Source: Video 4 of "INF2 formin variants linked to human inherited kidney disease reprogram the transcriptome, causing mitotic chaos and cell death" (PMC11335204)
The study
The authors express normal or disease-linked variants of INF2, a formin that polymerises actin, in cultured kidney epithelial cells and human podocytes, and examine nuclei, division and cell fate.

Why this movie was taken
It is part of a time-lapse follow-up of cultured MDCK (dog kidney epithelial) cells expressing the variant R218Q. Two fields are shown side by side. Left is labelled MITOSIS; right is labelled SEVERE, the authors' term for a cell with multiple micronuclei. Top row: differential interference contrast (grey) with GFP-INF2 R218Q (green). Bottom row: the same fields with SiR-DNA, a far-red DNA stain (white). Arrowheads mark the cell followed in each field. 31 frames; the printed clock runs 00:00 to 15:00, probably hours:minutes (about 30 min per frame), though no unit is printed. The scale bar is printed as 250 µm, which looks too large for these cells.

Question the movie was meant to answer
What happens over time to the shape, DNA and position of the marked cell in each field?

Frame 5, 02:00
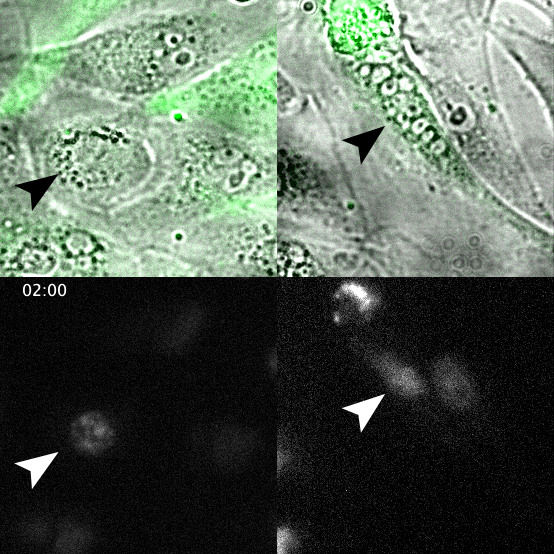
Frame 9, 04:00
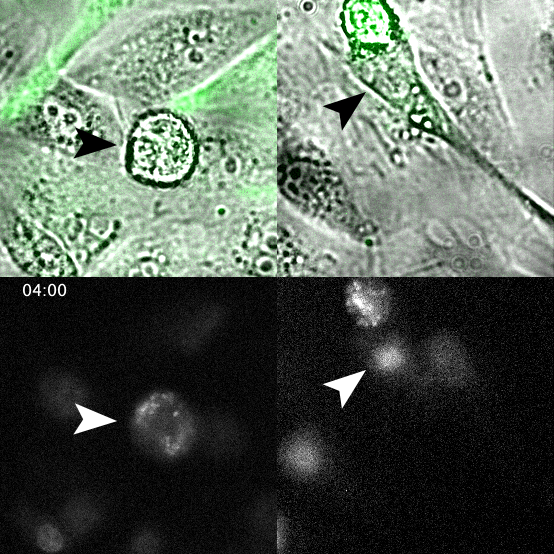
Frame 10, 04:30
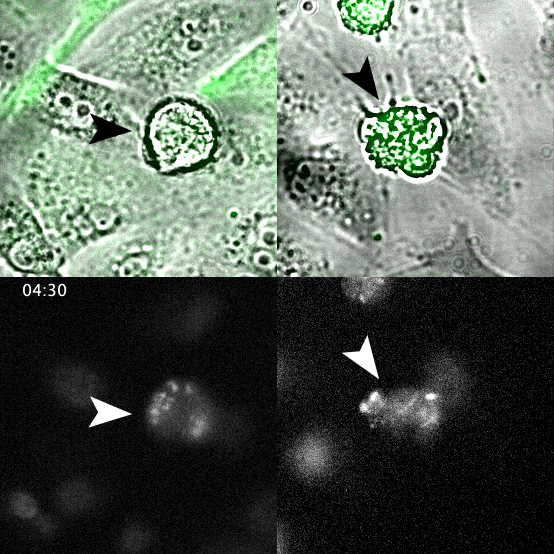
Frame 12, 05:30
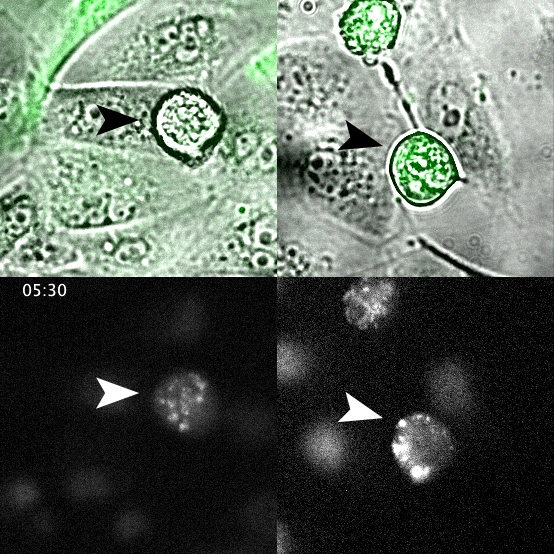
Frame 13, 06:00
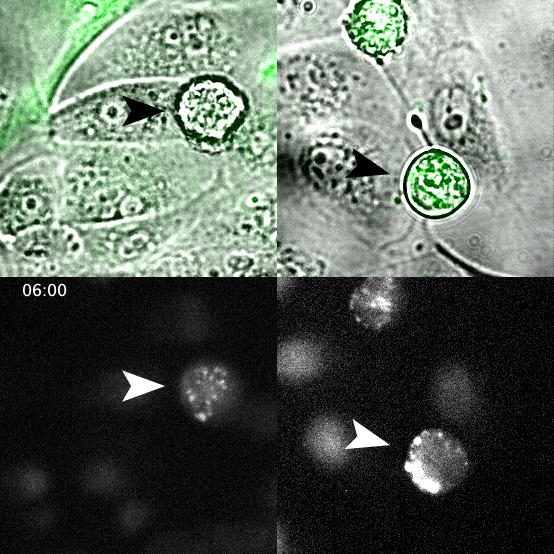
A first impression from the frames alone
Cell with little GFP-INF2 rounds normally but keeps its chromosomes scattered for about seven hours. Frames: chromatin condenses by frame 5 and the cell is round by frame 6. Its DNA is then a ring (7-8), two arcs (9-10), a loose band (11), scatter (12-13), cluster (15) and arc (17), with no plate, furrow or separating sets. Its GFP is weak beside its neighbours before rounding. Knowledge: cortical rounding and chromosome alignment use different machinery, so here they come apart. Inference: a low or earlier dose of R218Q may damage the spindle or centrosomes while sparing the cortex; dye and light stress remain possible.

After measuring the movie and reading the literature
Rounded cell stalls in mitosis, then dies
One dog kidney cell in a culture expressing a disease form of the actin-building protein INF2 rounded up for division, showed no recognisable chromosome plate in half-hourly pictures, stayed stuck for about seven hours and then shrank and died, which is what the source paper already reports for such cells.

What cannot be tested comes first. There is no spindle marker, no wild-type or untransfected cell filmed under the same light and dye, and no usable GFP dose, so the cause of arrest in this one cell is inference.

What is seen, in 1 of 1 marked mitotic cell: the nucleus is smooth until 01:30 and granular at 02:00; by 02:30 the cell is round. It stays round until 09:00, then shrinks at 09:30 as its DNA collapses into dense bodies. That is 6.5 hours round, and at most about 7.5 from condensation to collapse. No furrow, narrow plate or lasting pair of chromosome sets is visible.

The ring, arcs and scatter are real: the DNA profile is hollow at 03:00-04:30 and filled from 05:00. Clear scatter lasts about four hours, then DNA gathers into lobes. One control went against my measurement: the wild-type plate is much narrower than this cell's DNA, but two visibly misaligned L76P cells score like that plate. The absence of a plate therefore rests on the eye. A plate seen end-on or one lasting under 30 minutes is not excluded; the wild-type cell goes from prometaphase to anaphase in about 24 minutes.

The low GFP is also real but uninformative. Before rounding, the green excess equals the surroundings. The later rise is confounded by thickness and clipping. Weak tag signal is normal for this variant: the paper shows it at ten-fold contrast in a population where about 77% of cells have abnormal nuclei.

The best explanation is the paper's: prometaphase arrest from multipolar spindles, then death. Its population data show prometaphase accumulation, longer mitosis and frequent death in division, and Fig. 5I shows this very cell. The group's review mentions 'completely blocked mitosis'. Dye or light remains possible in a cell with so little GFP, though published SiR-DNA tests report normal congression or mitotic duration, and the paper's duration data used H2B-GFP.

That rounding and alignment come apart is ordinary: rounding depends on the actomyosin cortex (abstracts), and spindle-poisoned cells stay round (established knowledge; a check judges mitotic entry by rounding). Misaligned chromosomes recur in 2 of 2 round L76P cells of Video 1, but all four other movies are too short for an hours-long arrest. The observation stands and is already published; only the dose idea would be new, and one cell cannot support it.

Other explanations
1. SiR-DNA or light toxicity in a cell with little or no INF2, about 0.15. For: GFP at the display floor; long imaging; SiR-DNA damages DNA; strong light prolongs mitosis and delays alignment (abstract). Against: PMC10509460 found bipolar spindles and timely congression under the dye; PMC5962532 found unchanged mitotic duration; the paper's H2B-GFP and fixed-cell data show the defect without it. Not tested here.
2. End-on plate, or brief alignment or anaphase between samples, about 0.15 for frames 7-10. For: hollow ring (7-8), two arcs (9-10); wild-type plate-to-anaphase lasts well under 30 min; my shape measure fails to separate misaligned L76P cells from a plate. Against: separate beads near the cell edge, one mass in frame 11, no furrow, scatter again in 12-14. Not excluded.
3. Death after slippage rather than in mitosis, about 0.25 (compatible with the best explanation). For: lobed DNA in frames 16-19. Against: no respreading, no smooth micronuclei resolved.
4. Low-dose, spindle-selective action sparing the cortex, about 0.05. For: low GFP, round shape; round Video 2 cell with cortical actin. Against: one cell, unmeasured dose, low tag signal typical of all R218Q cells, rounding normal in most spindle arrests.

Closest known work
Nearest: PMC11335204 (source; passages and figures opened): same cell, same arrest and death. Left over as new: only the unproved idea that dose or selectivity matters in this cell. PMC11589041 (review, same group; passages opened): extra MTOCs hinder alignment, 'resulting in delayed or completely blocked mitosis', then death and detachment; no single-cell dose. PMC3006339 (passages opened): HeLa cells arrested by a kinesin-5 inhibitor, mitotic entry judged by rounding, mean 18.0 h to death; same course, different cause and timing. PMC10509460, PMC5962532 (passages opened): SiR-DNA causes anaphase bridges, DNA damage and G2 delay, not failed congression or longer mitosis in passages read. Not opened, abstracts only: PMC10620154 (light prolongs mitosis), PMC4696517 and PMC7423972 (rounding by actomyosin and pressure, the first in MDCK).

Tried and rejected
Axis ratio and short-axis width as a test for a plate: tried with a control and not relied on, since 2 of 2 misaligned L76P cells score like the wild-type plate. End-on plate for frames 7-8: not favoured, not excluded. Green rise after rounding as proof of INF2 expression: rejected (thickness, clipped DIC). SiR-DNA total as DNA content: rejected, it triples through rounding haze and condensation. Printed scale bar: 37 px for 250 µm would make the cell about 460 µm wide, so no µm lengths are used.

